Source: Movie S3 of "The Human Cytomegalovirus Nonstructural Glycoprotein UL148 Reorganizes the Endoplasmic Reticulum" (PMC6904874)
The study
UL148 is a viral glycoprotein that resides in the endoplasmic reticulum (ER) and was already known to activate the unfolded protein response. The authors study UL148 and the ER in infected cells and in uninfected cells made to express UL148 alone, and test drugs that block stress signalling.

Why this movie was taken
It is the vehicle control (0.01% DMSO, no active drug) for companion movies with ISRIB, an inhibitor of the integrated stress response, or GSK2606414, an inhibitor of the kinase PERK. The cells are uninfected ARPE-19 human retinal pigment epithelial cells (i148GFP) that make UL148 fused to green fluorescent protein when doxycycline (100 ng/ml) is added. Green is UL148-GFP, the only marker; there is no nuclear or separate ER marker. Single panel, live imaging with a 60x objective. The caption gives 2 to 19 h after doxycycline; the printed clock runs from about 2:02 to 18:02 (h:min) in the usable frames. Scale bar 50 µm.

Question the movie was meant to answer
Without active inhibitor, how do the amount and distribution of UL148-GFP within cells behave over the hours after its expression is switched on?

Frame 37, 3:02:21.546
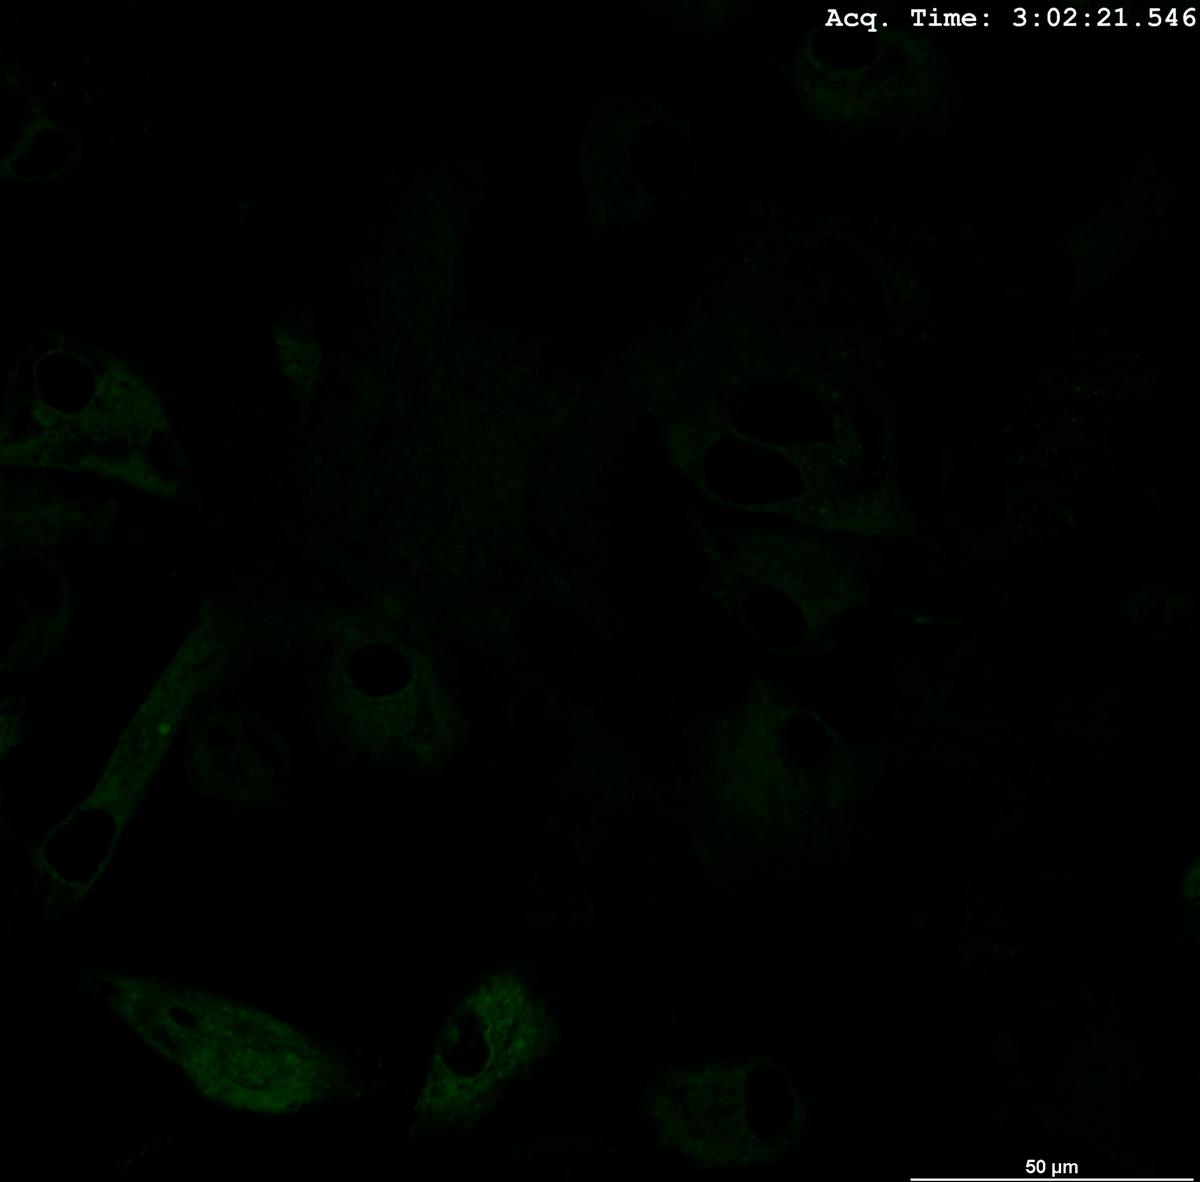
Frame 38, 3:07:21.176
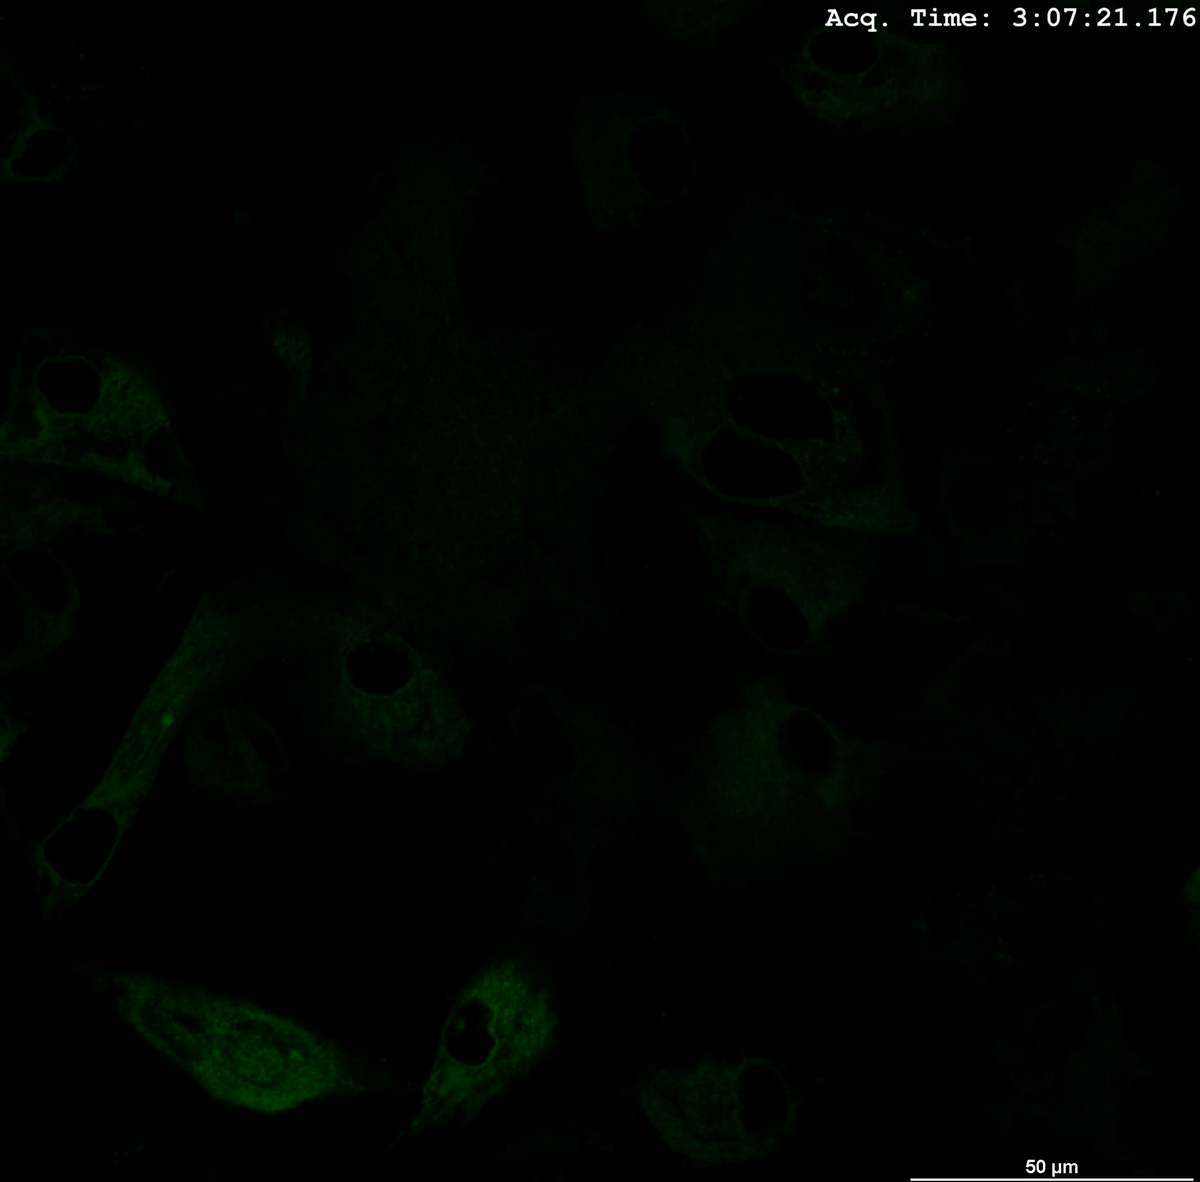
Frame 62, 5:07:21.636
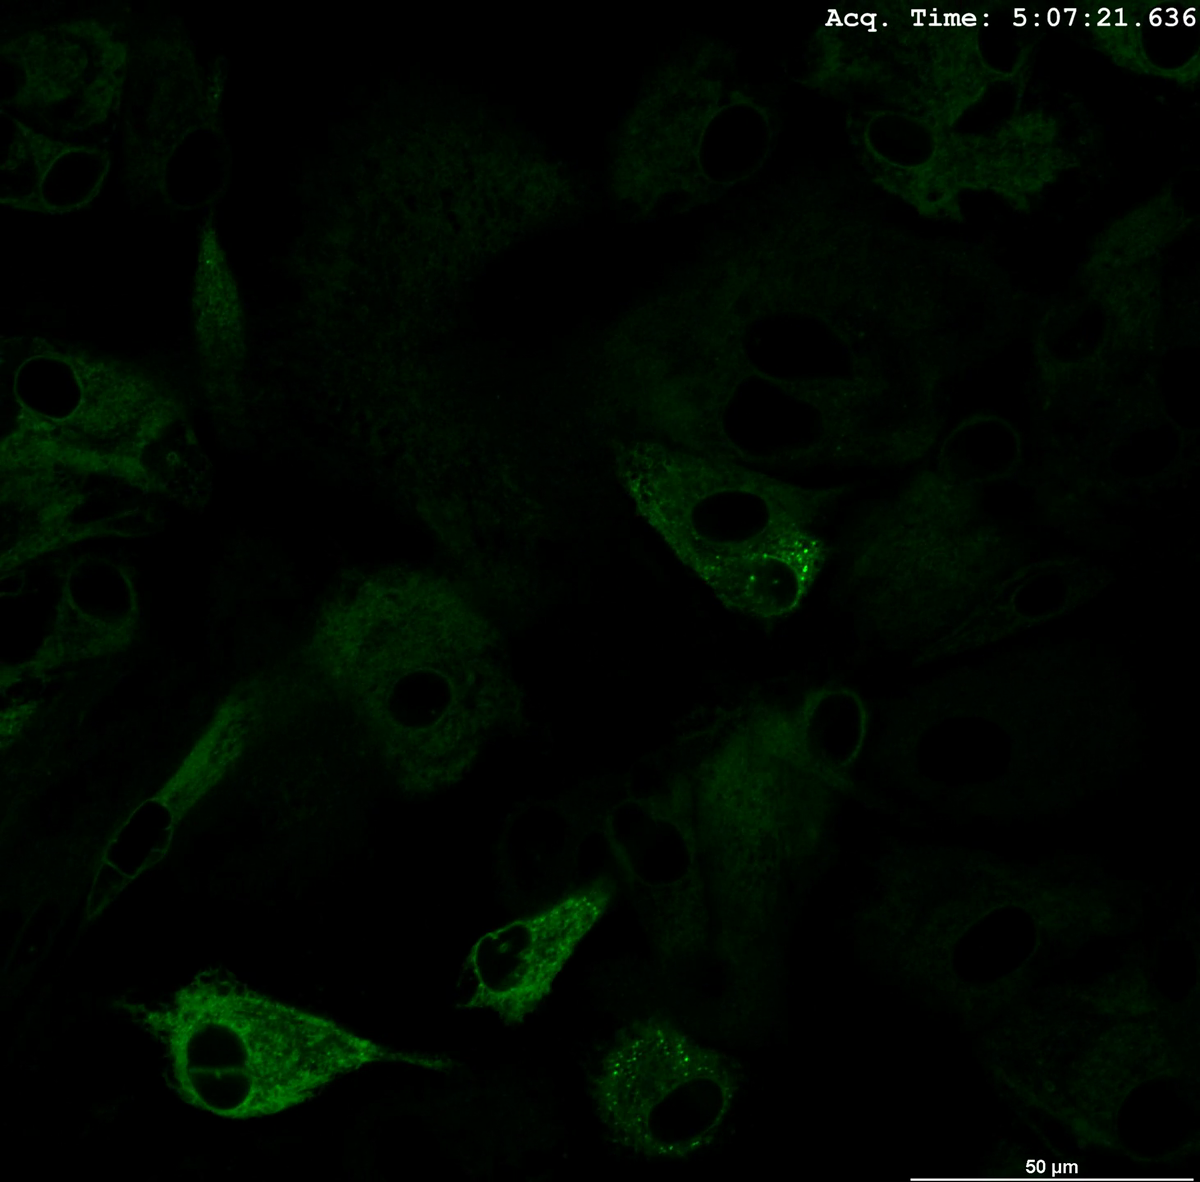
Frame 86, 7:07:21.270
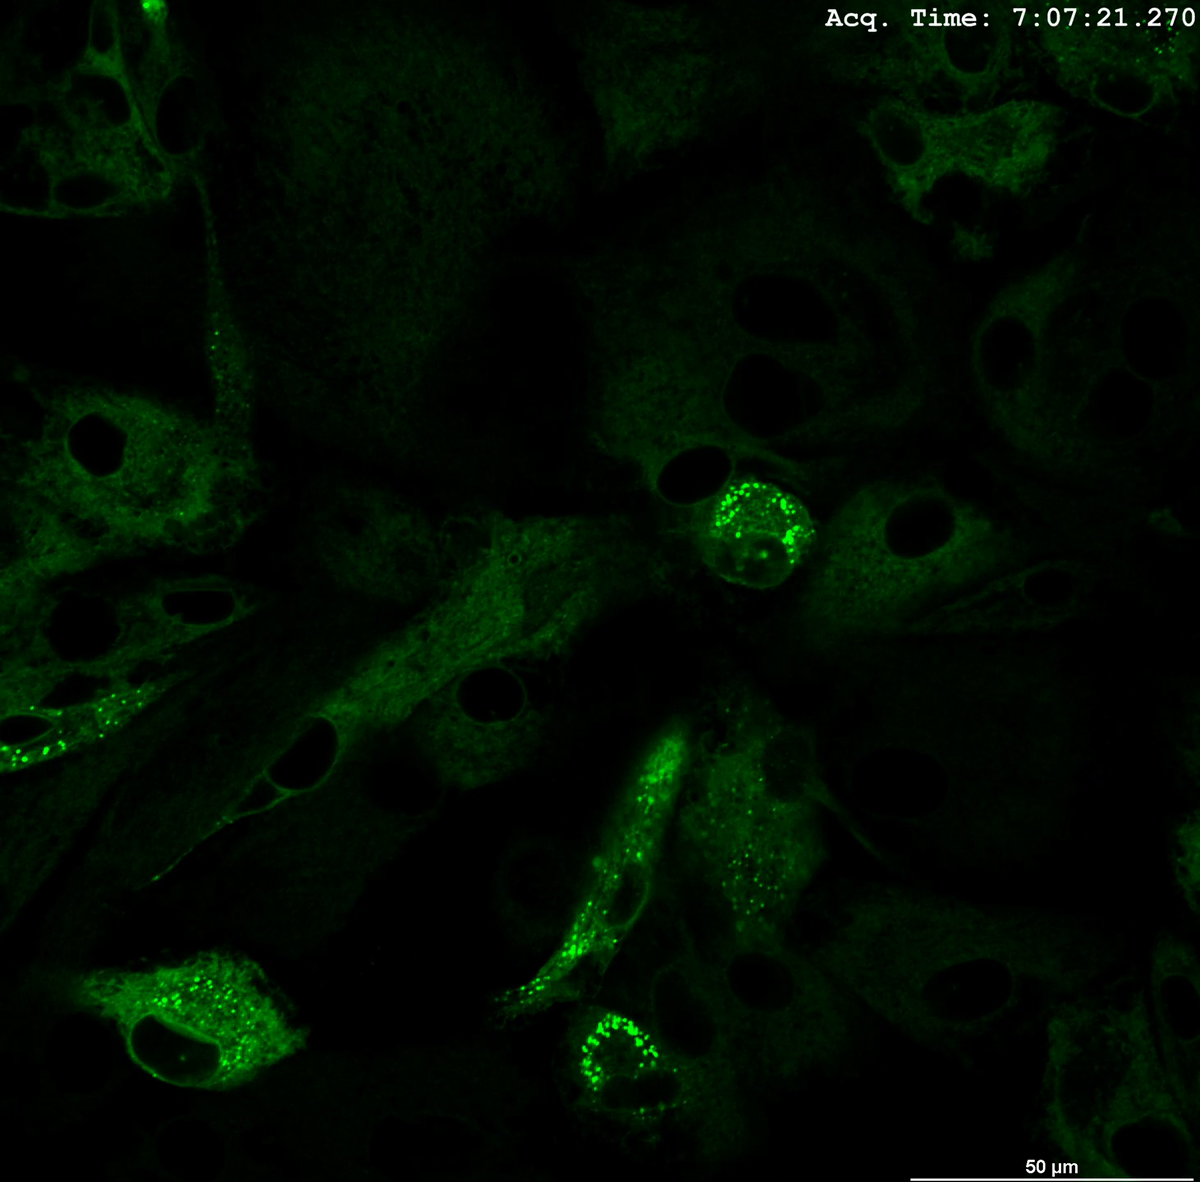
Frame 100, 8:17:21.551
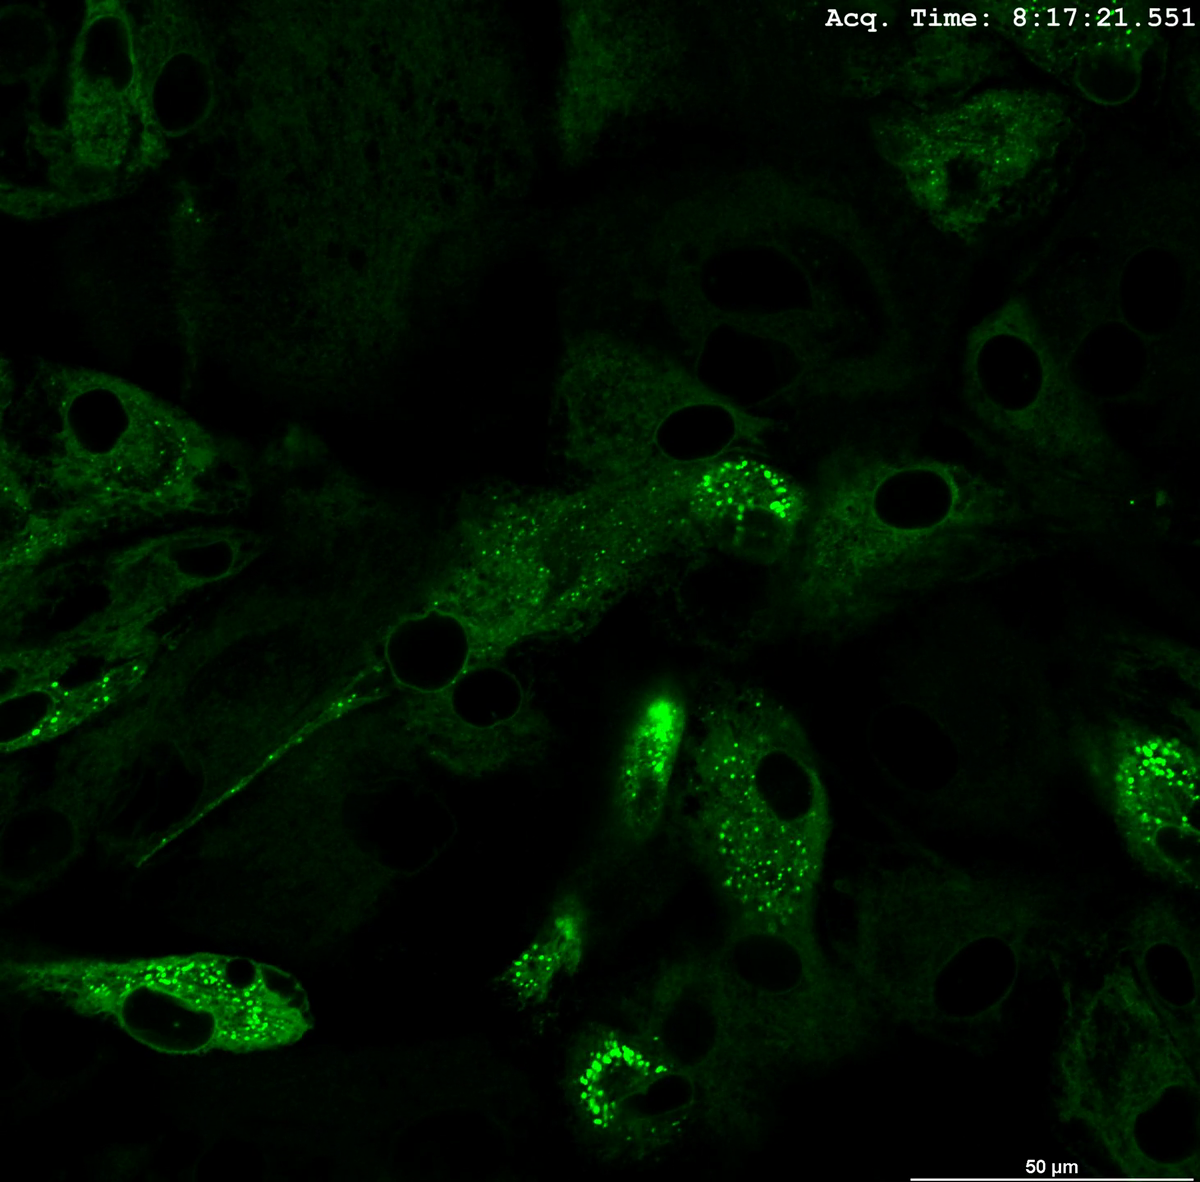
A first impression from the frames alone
Cells cluster UL148 in an order that does not follow their apparent brightness. Frames show the dim rounded cell becoming punctate near 4:27 to 5:07, while the much brighter spindle cell stays reticular until about 5:47 to 6:07. If concentration alone triggered clustering, the brightest cell should lead. A cell-specific factor such as chaperone supply, stress state, ER shape or redox state may set the threshold (inference). A single optical section may misreport true concentration in a rounded versus a flat cell.

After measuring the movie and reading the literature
Brightest cell is not first to cluster UL148
Cells that make more of the viral protein UL148 usually clump it earlier, but in one film the brightest of 12 tracked cells clumped later than four dimmer ones, so visible amount alone may not set the timing.

The deciding tests, UL148 per ER volume and a stress reporter, cannot be run: the movie has one marker and one optical section. The broad title also fails. Among 12 hand-picked cells, brighter ones clump UL148 earlier in 52 of 63 untied pairs (rho -0.77). The 11 exceptions lie among the eight brighter cells.

The specific case is real as an appearance. UL148-GFP is first diffuse, then punctate. The dim rounded cell B is speckled by about 4:30-4:50 at 25-27 grey levels. The spindle cell A, the brightest tracked, is still reticular at 62, and its spots stand out only around 6:00-6:40, at 82-88. The early cell D is not dim and drops out.

Bright diffuse signal hides weak spots. B's spots pasted into A at the same clock times go undetected, and at the lowest usable prominence there is no lag. A's true first moment is therefore unknown. What survives is narrower. At 3:17 A was already brighter than B at onset, and spots like B's at 4:57-5:07 would have been detected there but were absent; B's very first spots would have been missed. At that time no tracked cell had spots, so a shared clock could also explain it. Later, A's spots reach an equal absolute prominence of 40 about 65 min after B's. The nuclear rim keeps the 2.6-fold gap.

One other movie adds a clean exception. In S1 a giant flat cell stays smooth at 80 while a neighbour was punctate at 71 more than two hours earlier; the neighbour's spots of 5:47 would have been detected in it (skewness 2.3-2.5 against 0.07). Its flatness leaves ER packing open. S4 looked similar but its pasting test was mixed, so it is inconclusive; S5 was not tested by cell. Rh159-GFP stays reticular.

Seen: level predicts most of the order, with a few bright laggards. Untested: why. A lag, chance nucleation or a permissive stress state would fit; the paper's result that ISR inhibition impedes puncta at comparable UL148 level makes the last plausible only. The paper gives population timing; Fig. 10C shows A reticular at 5 h without comment. The nearest opened paper, on alpha-synuclein, finds a strict concentration threshold; BCL10 shows nucleation-limited exceptions. What remains new is a small, hand-picked UL148 example.

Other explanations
1. Section, thickness or ER packing misreports concentration (about 20%). For: A rounds up at f64-76; the S1 giant is very flat and may have a low UL148 per cell volume or more ER per pixel. Against: the rim shows the same 2.6-fold gap between A and B; it was not measured for the S1 pair. The decisive test (ER-volume marker or z-stack) cannot be run.
2. Masking by diffuse signal (about 15% as the main cause). For: same-time pasting fails in A, no lag at prominence 25, mixed detection in S4 L and Q (0.43-2.12). Against: A at f40/f48 with B's f60-62/f62 spots; S1 giant.
3. Common time gate of about 4.5 h plus overshoot in fast-rising cells (about 10% as sole cause). It can explain A's lack of spots at f40-48, when no tracked cell had any. It does not explain A's later lag in growth or the S1 giant.
4. Pure brightness threshold. Most cells start at 23-44; A (88) and C (60) do not fit unless 1-3 apply.
5. Movie artefact (splicing, saturation): not supported.

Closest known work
Nearest opened: PMC6484782 (passages). Single-cell alpha-synuclein inclusion onset in yeast is strictly concentration- and not time-dependent, though 83-86% of cells reaching threshold formed inclusions. Same question; different protein, compartment and organism, with normalised expression. What is left as new: the same kind of single-cell order for UL148 in the ER, mostly following level with a few exceptions.
PMC9342958 (opened, passages): BCL10 monomeric and polymerised cells overlap in expression because nucleation is stochastic. Same logic, cytosolic protein, FRET assay.
PMC3618057 (opened, passages): immobile YFP-Langerin puncta made of stacked ER; no onset against level in the passages read.
PMC6904874 (source; passages and figures): population timing and ISR dependence only.
PMC4649990 (Russell bodies): not opened, a lead only.

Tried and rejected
- Onset by skewness alone: biased against bright cells; absolute prominence and pasting tests added.
- Prominence of the pasted spots moved little (for example giant f94 18 to 23-24; A f40 11 to 13-16), so detection in the pasting tests rests on skewness.
- S4 as a repeat: dropped to inconclusive. P's spots pasted into L gave skewness 0.61-2.12, often below 1. Q was only briefly smooth (skewness already 1.14 at f104).
- S1 cell Y was at 84 at f70 with skewness 0.13 and small visible puncta: skewness under-calls puncta in bright cells.
- Tiles: in S3 bright tiles are more often punctate (rho 0.40-0.52, f96-180), against the broad title; near zero or mixed in S1, S4 and S5. S1 has 16% false calls at f46.
- Nuclear-rim segmentation failed in most C frames and was imperfect in A.
- Cell L's automatic onset (f106) was false and set to about f182 by eye; H's first value is contaminated by a neighbour. D is not a dim cell.

